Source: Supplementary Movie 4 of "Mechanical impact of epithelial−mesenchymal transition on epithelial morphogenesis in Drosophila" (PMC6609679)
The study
The authors ask whether cells beginning an epithelial-mesenchymal transition affect the shape of the surrounding epithelium. They use Drosophila leg discs and embryos, live imaging, laser cuts and a computer model.

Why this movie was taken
It is part of the description of myosin II in the unperturbed embryo during mesoderm invagination, the first morphogenetic movement of the embryo. The embryo is a sqhKI[eGFP] knock-in, in which the whole pool of myosin II is tagged with eGFP (green). No other marker is shown. Three views of the ventral region are shown, with orange boxes on the schemes marking their position: ventral (top left; anterior up), transversal (bottom left; ventral side up) and longitudinal (bottom right; ventral side up, anterior left). The outer, ventral surface is the apical side of the cells. Frame interval is not stated. Scale bars are unlabelled; those in the matching figure are 10 µm.

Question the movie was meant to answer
Where is myosin II in the ventral cells, and does its distribution change over time?

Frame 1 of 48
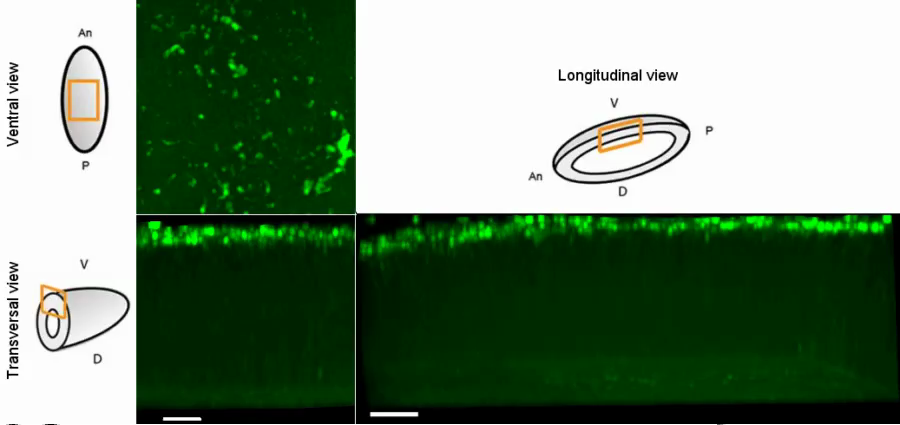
The ventral cells are a single sheet of tall, columnar epithelium, formed when membranes grew inward between the nuclei of the syncytial embryo. From other work, the transcription factors Twist and Snail then instruct the presumptive mesoderm to constrict: Fog signalling and T48 recruit RhoGEF2 to the apical cortex, Rho1 activates Rok, and Rok phosphorylates the myosin light chain. Myosin II assembles into filaments that pull on cortical actin, and adherens junctions pass that tension from cell to cell until the sheet bends inward. Because eGFP tags the whole myosin II light-chain (Sqh) pool, the signal reports where myosin is concentrated, but not directly how much force it makes. The three views ask whether any myosin also appears elsewhere along the cells' apico-basal axis as they fold.

Here the cells have begun, or are just about to begin, constricting. Myosin is already concentrated in an apical band, yet from the ventral side it forms separate, uneven patches, not a continuous network, and the surface shows no furrow. The lateral regions hold only diffuse signal with a few faint streaks. A weak basal layer with small spots is probably myosin left from the closing cellularization front.

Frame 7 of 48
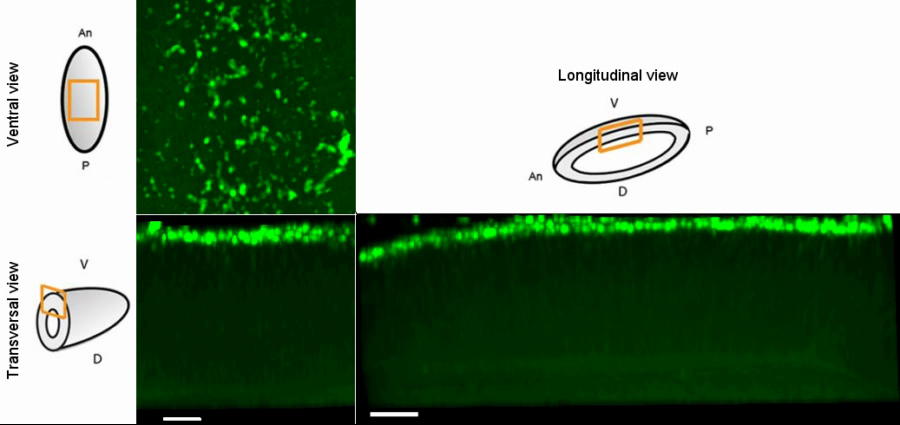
The ventral cells are loading more myosin II onto their apical cortex, without yet bending the sheet. Across this interval the apical spots gradually become brighter and more numerous, and some join into short chains. In both sections the ragged apical band tightens into a brighter, more even layer. This fits Rho1/Rok activation spreading through the mesoderm and assembling more myosin into filaments. In other studies of these cells, myosin first gathers in pulsed medial clusters that later link across junctions; these spots probably are such clusters, but without a membrane marker they cannot be assigned to medial cortex or junctions.

The apical surface shows no furrow, so accumulation precedes visible tissue folding. Laterally, myosin remains diffuse, with only faint streaks. The small basal spots disappear early, consistent with disassembly of leftover cellularization myosin, though they could have left the section. The large branched patch at one side hardly changes, unlike the surrounding spots, so it probably is not part of this new contractile pool.

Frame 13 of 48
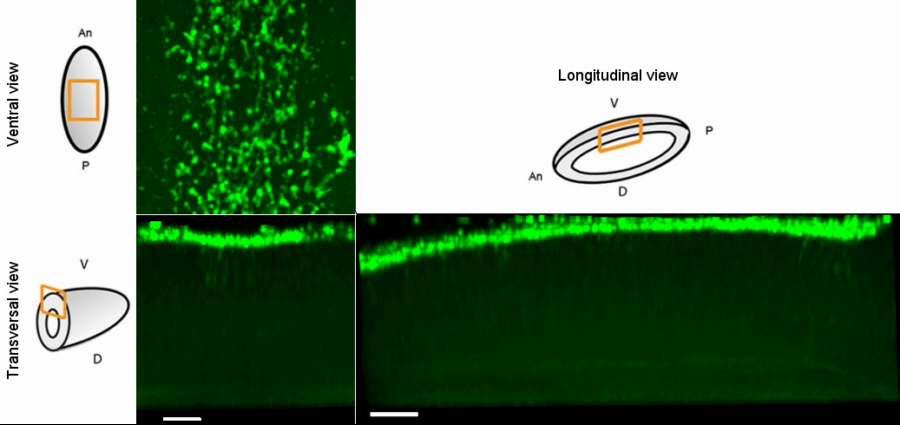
The mesoderm is beginning to turn its apical myosin into tissue bending. Clusters multiply within a broad strip along the ventral midline, while the outermost flanks keep few, so the contractile domain now has clearer borders. In the transverse section the central apical layer becomes continuous and sags below its flanks late in the interval: a first shallow groove. Lengthwise the layer stays smooth, so the new curvature is mainly across the embryo. In other studies tension is higher along the anterior-posterior axis and cells narrow mostly across it; a few short chains of clusters run that way here, but the population is not yet clearly more aligned than before.

Faint streaks also strengthen beneath the groove, running from the apical layer down the upper lateral sides. They may be lateral cortical myosin, which could pull along the cells' height, but they are weak enough that blur from the bright apical layer could contribute.

The basal side changes too. Its haze dims beneath the midline almost to the level of the cytoplasm above, yet stays brighter beneath the flanks. This fits loss of basal myosin from the mesoderm, which in other work falls faster there than in the ectoderm and is needed for the cells to change shape (PMC6276876).

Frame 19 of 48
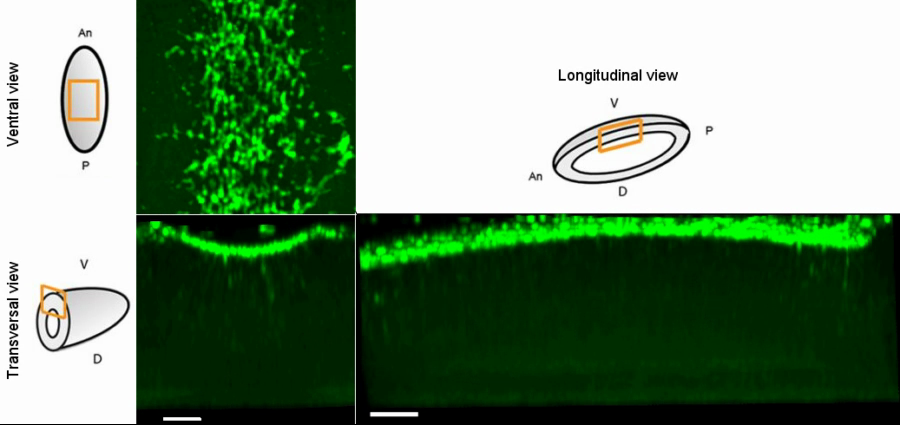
The mesoderm is now folding as one contractile sheet. In the transverse section the shallow groove deepens steadily into a smooth bowl, its central apical layer compact and its flanks forming raised shoulders. From the ventral side the myosin strip narrows toward the midline, and clusters once well separated crowd and join into branching chains, somewhat longer along the anterior-posterior axis. Cell constriction is probably bringing existing clusters together while more myosin assembles, linking neighbours into a supracellular network. Tilting of the groove walls must add some apparent narrowing. Lengthwise the layer does not buckle, so folding remains mainly across the embryo.

Lateral myosin becomes more convincing: streaks and small spots now lie well below the groove, some detached from the apical layer, and similar ones appear near both ends of the longitudinal section. Blur alone now explains them less well. They are probably lateral cortical accumulations that could pull along the cell height, though no force is measured here. Beneath the groove the basal haze fades to the level of the cytoplasm while it persists beneath the flanks, so basal myosin is being lost mainly from the folding cells.

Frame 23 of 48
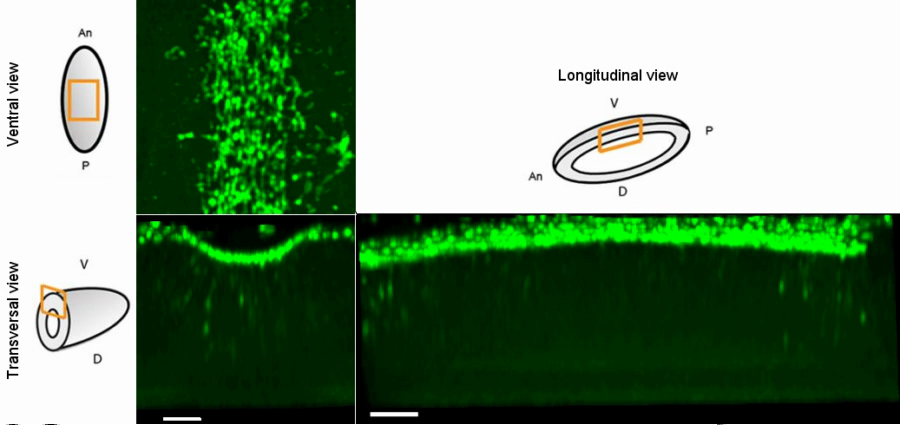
The folding mesoderm now concentrates myosin along its lateral sides as well as at its apex. In the transverse section, faint streaks give way to brighter, vertically elongated spots beneath the groove, mostly in the last two frames, with some reaching about midway down the cells. Similar spots strengthen near both ends of the longitudinal section. Many are separated from the apical layer by dim cytoplasm, so blur can no longer explain them. They are probably actomyosin on lateral cortices, placed to shorten cells or transmit apical pull inward. Their patchiness suggests that neighbouring cells assemble it at different times, or that the section cuts only some cortices.

Apical constriction continues in parallel: the groove deepens with steeper walls while the myosin strip narrows and its clusters crowd together. The flanking shoulders keep only discrete spots, perhaps junctional, so strong accumulation remains confined to the invaginating cells. The basal side still shows no new accumulation.

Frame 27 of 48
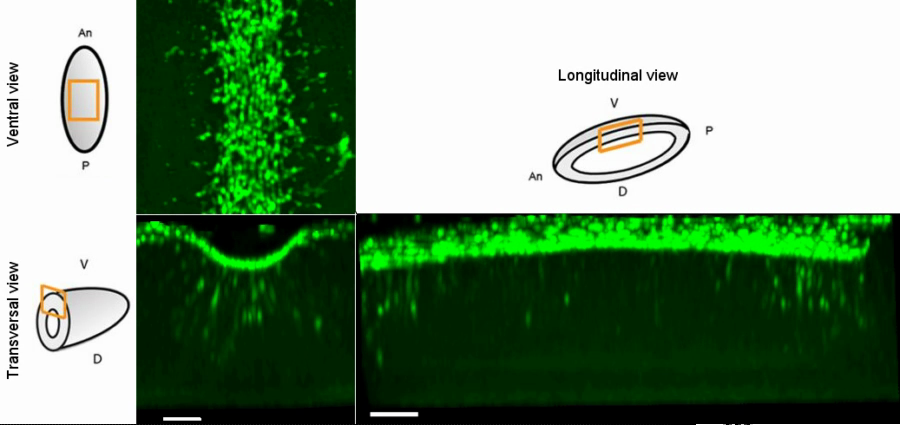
The invaginating mesoderm is building a wider lateral myosin II array while its apical layer keeps contracting. In the transverse section, scattered spots multiply into streaks that fan out beneath the groove, upright at the midline and tilted on either side. That orientation fits lateral cortices of cells whose apices are drawn together while their bases stay spread, although membranes are unlabelled.

Lengthwise, streaks thicken most toward the posterior end, some meeting the apical layer, and a few now appear in the sparse middle, so recruitment remains uneven from cell to cell. Several spots persist in nearly the same place from frame to frame, arguing for stable cortical accumulations, not brief flicker. Myosin is probably assembling locally on the lateral cortex, but flow from the apex could also contribute. Together with apical tension, lateral pull could shorten cells and draw the groove inward.

The groove deepens modestly as the apical strip narrows; basal myosin stays low.

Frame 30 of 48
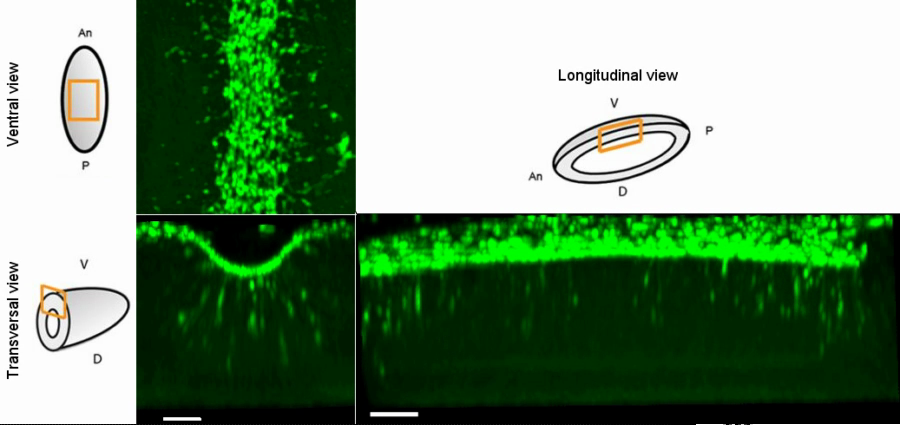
The mesoderm is extending lateral myosin II recruitment to more of its cells along the embryo's length. Streaks now appear in the formerly sparse middle of the longitudinal section, so the difference from the two ends, already densely marked, is shrinking. Some short spots become long, thin streaks, and one posterior streak brightens where it joins the apical layer. In the transverse section the streaks form a fuller radial fan. Myosin is probably spreading along lateral cortices that span much of the cell height.

The apical layer moves inward while at least one persistent mid-lateral spot keeps nearly the same depth, so the gap between them narrows. This would fit shortening of the upper part of the cell, and it gives no sign of that spot flowing away from the apex, though cells may shift through the section.

Apical contraction continues, with a narrower, more crowded ventral strip and a slightly deeper, steeper groove. Basal myosin shows no clear accumulation.

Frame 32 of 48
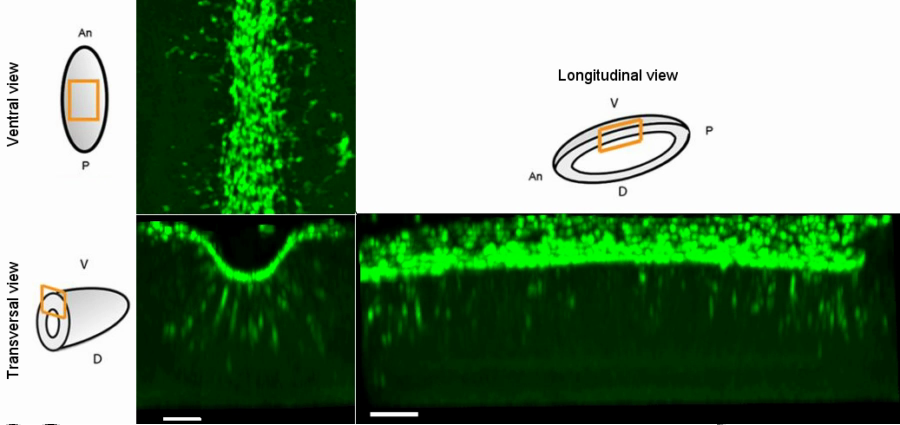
The mesoderm keeps folding inward while its lateral myosin II is remodelled more than expanded. In the transverse section the groove becomes slightly deeper, with a narrower floor and steeper walls, and the ventral strip narrows again, consistent with continuing apical contraction. Beneath the floor, lateral myosin forms longer, more continuous streaks converging on the groove, probably along cortices of cells being squeezed into wedges.

Lengthwise, the streak joined to the apical layer shrinks over both steps to a short stub. Its tip stays near the same depth or retreats slightly as the layer descends, so the cortex there may be shortening, though disassembly or drift out of the section could look the same. A neighbouring mid-embryo spot also keeps its depth and becomes more compact as the apical layer approaches it, which fits upper-cell shortening at that site. Toward both ends, however, several deeper spots move inward as far as the layer or farther. Those cell bodies are probably already being carried inward, perhaps lengthening between apex and spot, so shortening is not uniform along the mesoderm. Other spots fade or brighten between frames, so lateral accumulations differ in persistence. Basal myosin remains low.

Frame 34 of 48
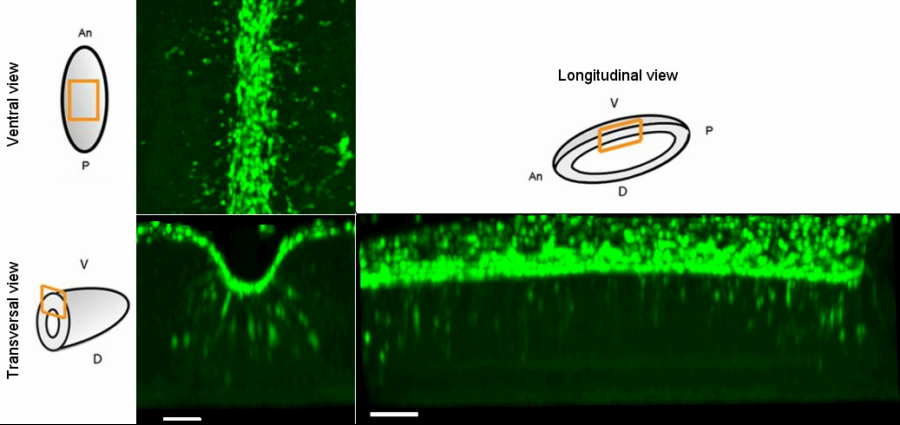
The mesoderm is now sinking inward more clearly, with apical contraction and inward bending continuing together. In the transverse section the groove changes from a broad bowl to a deeper, narrower U, and the ventral myosin strip narrows in step. Part of that narrowing must come from the walls steepening out of the ventral view. The apical layer descends along the whole longitudinal section, so this length of mesoderm moves in together.

Lateral myosin persists but is not clearly increasing. Beneath the groove its streaks splay at wider angles, as expected if they follow lateral cortices of cells becoming wedges. Lengthwise, a few mid-embryo spots now shift inward slightly, but less than the apical layer, so the gap still shrinks. Earlier, spots kept their depth; now the upper cell body is probably shortening while also being carried inward. The compact spot nearest the apical layer dims and stretches, so individual accumulations turn over or leave the section. Basal myosin remains low.

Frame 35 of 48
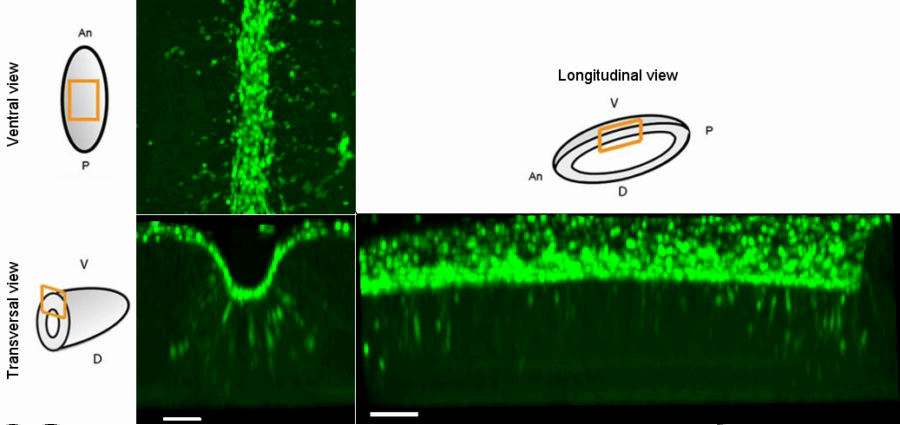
The mesoderm is sinking inward with its lateral cell bodies increasingly carried along. In the transverse section the U-shaped groove deepens and narrows by another step, and the ventral myosin strip narrows with it. The apical layer descends along the whole longitudinal section, so this stretch is still moving as a unit.

Lengthwise, the mid-embryo lateral spots respond unevenly. A few near the apical layer move inward less than it does, so the upper cell body there is probably still shortening. Others, including faint deeper streaks, shift about as far as the layer or slightly farther, which fits whole-cell translocation better than shortening alone. Because spots also change shape and could drift through the section, this mix is suggestive, not measured.

Lateral myosin persists beneath the groove and toward both ends, but several mid-embryo streaks dim, so the array is being remodelled, not expanded. Basal myosin remains low.

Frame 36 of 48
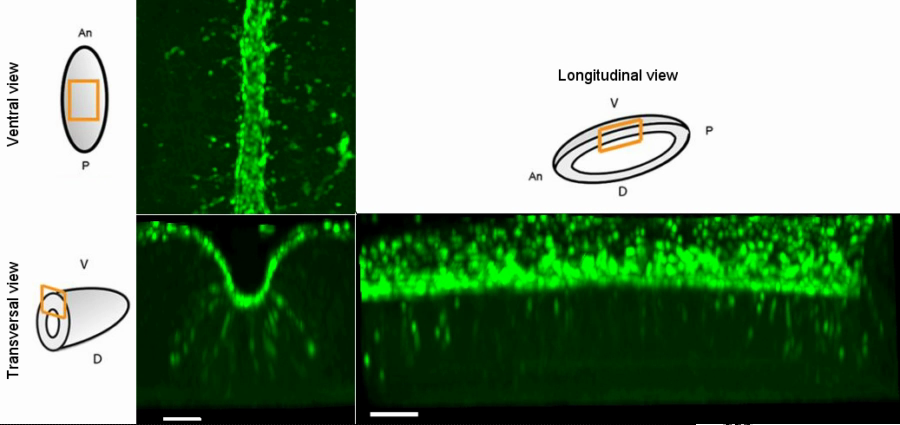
The mesoderm keeps sinking inward, and the upper parts of its cells now seem to travel with the apex more than shorten beneath it. In the transverse section the groove deepens and its walls steepen toward a narrow U. The ventral myosin strip narrows with it, and the apical layer descends along the whole longitudinal section.

In the anterior-to-middle stretch, several lateral myosin spots just beneath the apical layer move inward about as far as it does, so the gap that was closing in earlier intervals is largely kept. That fits whole-cell translocation, though it is only one step. Deeper spots vary: one keeps pace, while a neighbouring streak barely shifts, so some shortening may continue at mid-height.

The lateral array is still being remodelled. One long streak becomes a brighter spot with a fainter tail, and a new spot brightens nearby, probably through local assembly, though movement into the section is possible. Basal myosin remains low.

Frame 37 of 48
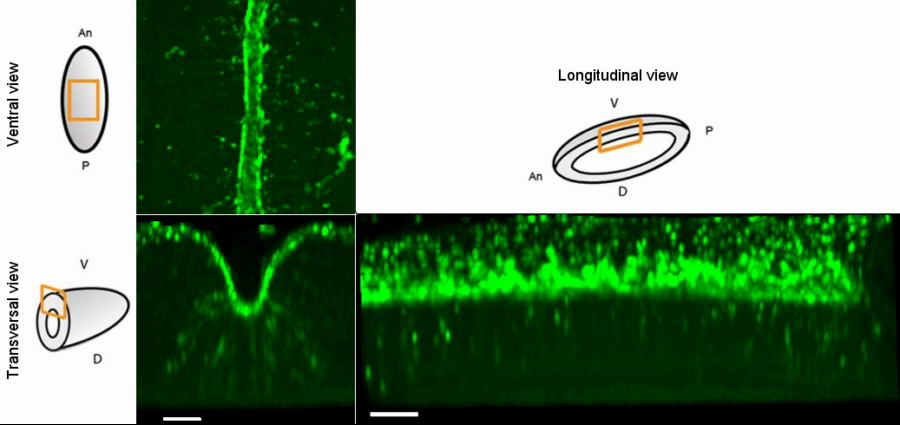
The mesoderm is closing its furrow into a narrow cleft while the upper cell bodies travel inward with their apices. In the transverse section the U sharpens toward a V, with a deeper, tighter floor and steeper walls. The ventral myosin II strip narrows again, and much of its length now resolves into two bright rails flanking a dimmer midline. These are probably the steep walls seen nearly edge-on, with the floor sinking deeper, rather than loss of midline myosin, since the floor still carries signal in cross-section.

Lengthwise, the apical layer descends again, and most mid-embryo lateral spots move inward as far or somewhat farther. This second step strengthens the case for whole-cell translocation. At least one deeper spot hardly moves, so the cell body between it and the upper spots may be shortening, though drift through the section remains possible. A small spot appears at the layer's inner edge and several streaks change brightness, so lateral myosin is still remodelling. Basal myosin remains low.

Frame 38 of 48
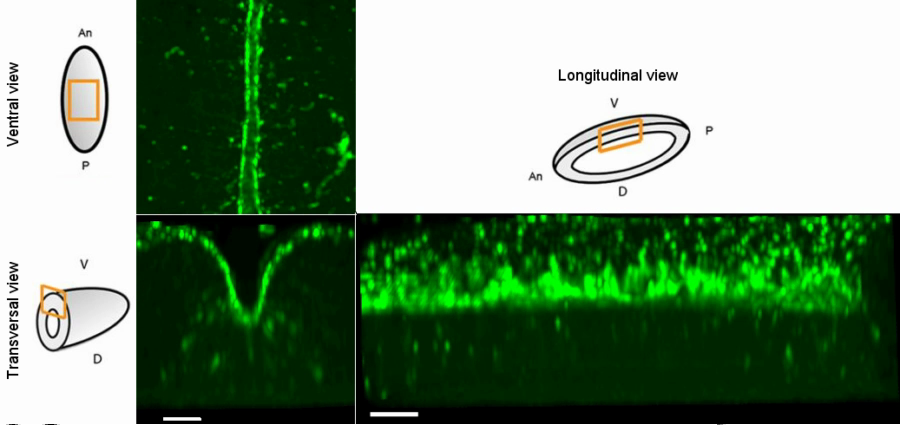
The mesoderm is closing its furrow to a sharp V while its cells move inward as whole units. In the transverse section the floor drops another clear step and the walls draw together. From the ventral side the two myosin II rails lie closer and are separated by a dim midline along nearly the whole strip, as expected if the furrow lips approach while the floor sinks out of view.

Lengthwise, the apical layer descends again, and the traceable mid-embryo lateral spots keep roughly the same distance beneath it, including one nearly touching the layer. This third step further supports translocation of the upper cell bodies, with little shortening there.

Lateral myosin now looks weaker: several mid-embryo streaks fade, and the fan beneath the groove breaks into shorter, scattered spots. Local disassembly is likely, though cells moving through the section or signal loss with depth could contribute. The fast inward movement therefore shows no accompanying rise in lateral myosin. Basal myosin remains low.

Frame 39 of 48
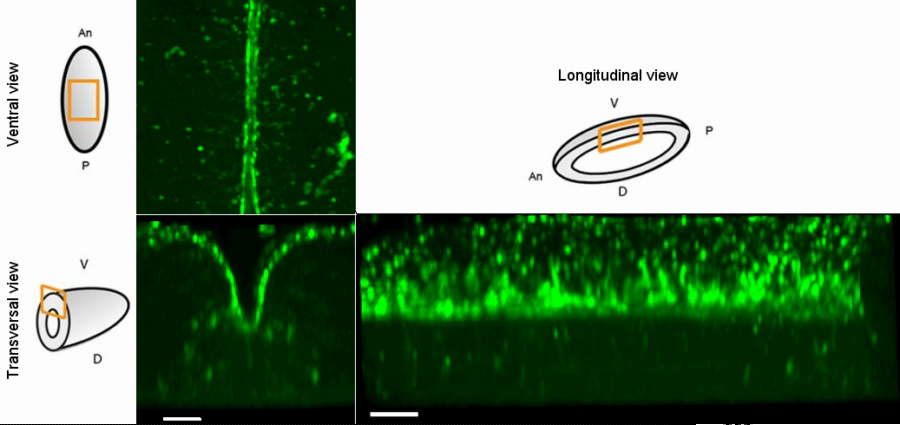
The mesoderm keeps translocating inward as a coherent block, now trailing its furrow walls. Lengthwise, the apical layer drops again, and most traceable lateral myosin spots just beneath it move about as far. This fourth step adds to the case for whole-cell movement, with little upper-cell shortening. A deeper anterior spot moves somewhat less, so mid-height shortening may continue.

Many myosin clusters between the outer surface and the apical layer, probably on the furrow walls, also descend almost as far as the floor, while those at the surface barely move. The floor therefore seems to pull the walls down with it, perhaps drawing flanking cells toward the furrow lips. The transverse V narrows, and the ventral rails come closer together.

The apical layer breaks into more separate clumps with dimmer stretches between them, and several lateral spots fade. Myosin may be disassembling or redistributing, but signal loss with depth could contribute. Basal myosin remains low.

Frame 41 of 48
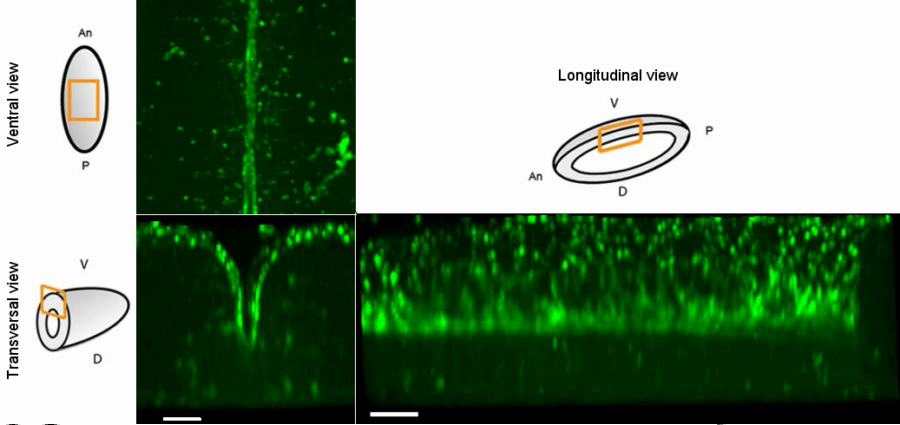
The mesoderm is closing its furrow into a deep slit while the myosin II on its invaginated apices weakens. In the transverse section the V becomes Y-shaped: its lower walls run almost parallel and nearly touch, and the floor drops further. From the ventral side the two rails draw into a thinner, dimmer strip, still partly double toward the posterior.

Lengthwise, the apical layer sinks in both steps but loses its bright mid-embryo clumps, leaving a diffuse band with a few foci; the posterior end stays brighter. Surface clusters remain bright and a static bright patch at the surface does not fade, which argues against general bleaching. The layer loses about a third of its brightness while sinking through only about a tenth of the imaged depth, so light loss with depth is unlikely to be the whole cause. Disassembly of apical myosin is probable, though scattering by the folded tissue and the section passing between the walls could also dim it.

Lateral myosin is sparse. One persistent mid-embryo spot moves inward less than the layer, while another faint one keeps up or moves farther, so translocation still dominates with some local shortening. Basal myosin remains low, so inward movement continues without a visible myosin rise anywhere.

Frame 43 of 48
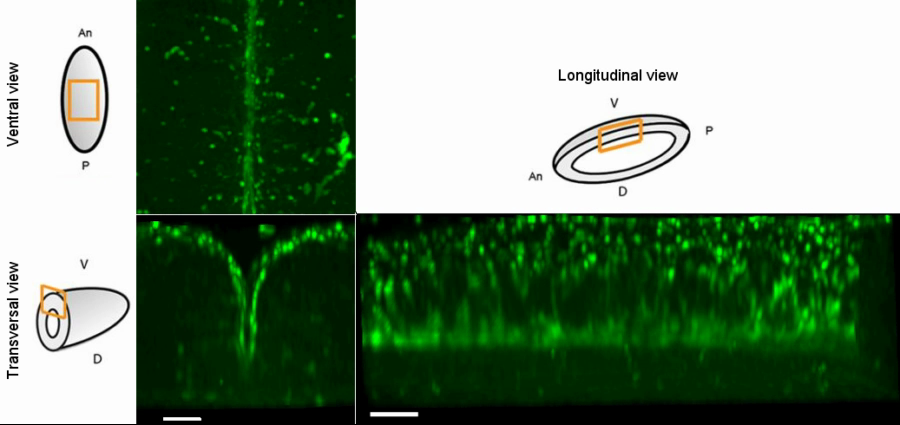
The mesoderm is still sinking inward at a steady pace, now stretching its furrow walls as it deepens. In the transverse section the slit lengthens in both steps, its lower walls nearly touching. Lengthwise, the apical layer descends by similar amounts each time while surface clusters barely move. Wall clusters follow, and a dimmer zone opens between many of them and the floor, crossed by thin upright myosin II streaks. The wall apices are probably being drawn out by inward pull, though less wall tissue in the section could look similar.

Apical myosin keeps fading: mid-embryo foci dim and the ventral rails merge into a weak band. Continued disassembly is probable, with depth loss still possible. One focus in the layer and the lateral spot beneath it both descend, the spot somewhat less; a deeper spot hardly moves. Some shortening therefore accompanies translocation. No new lateral or basal accumulation appears.

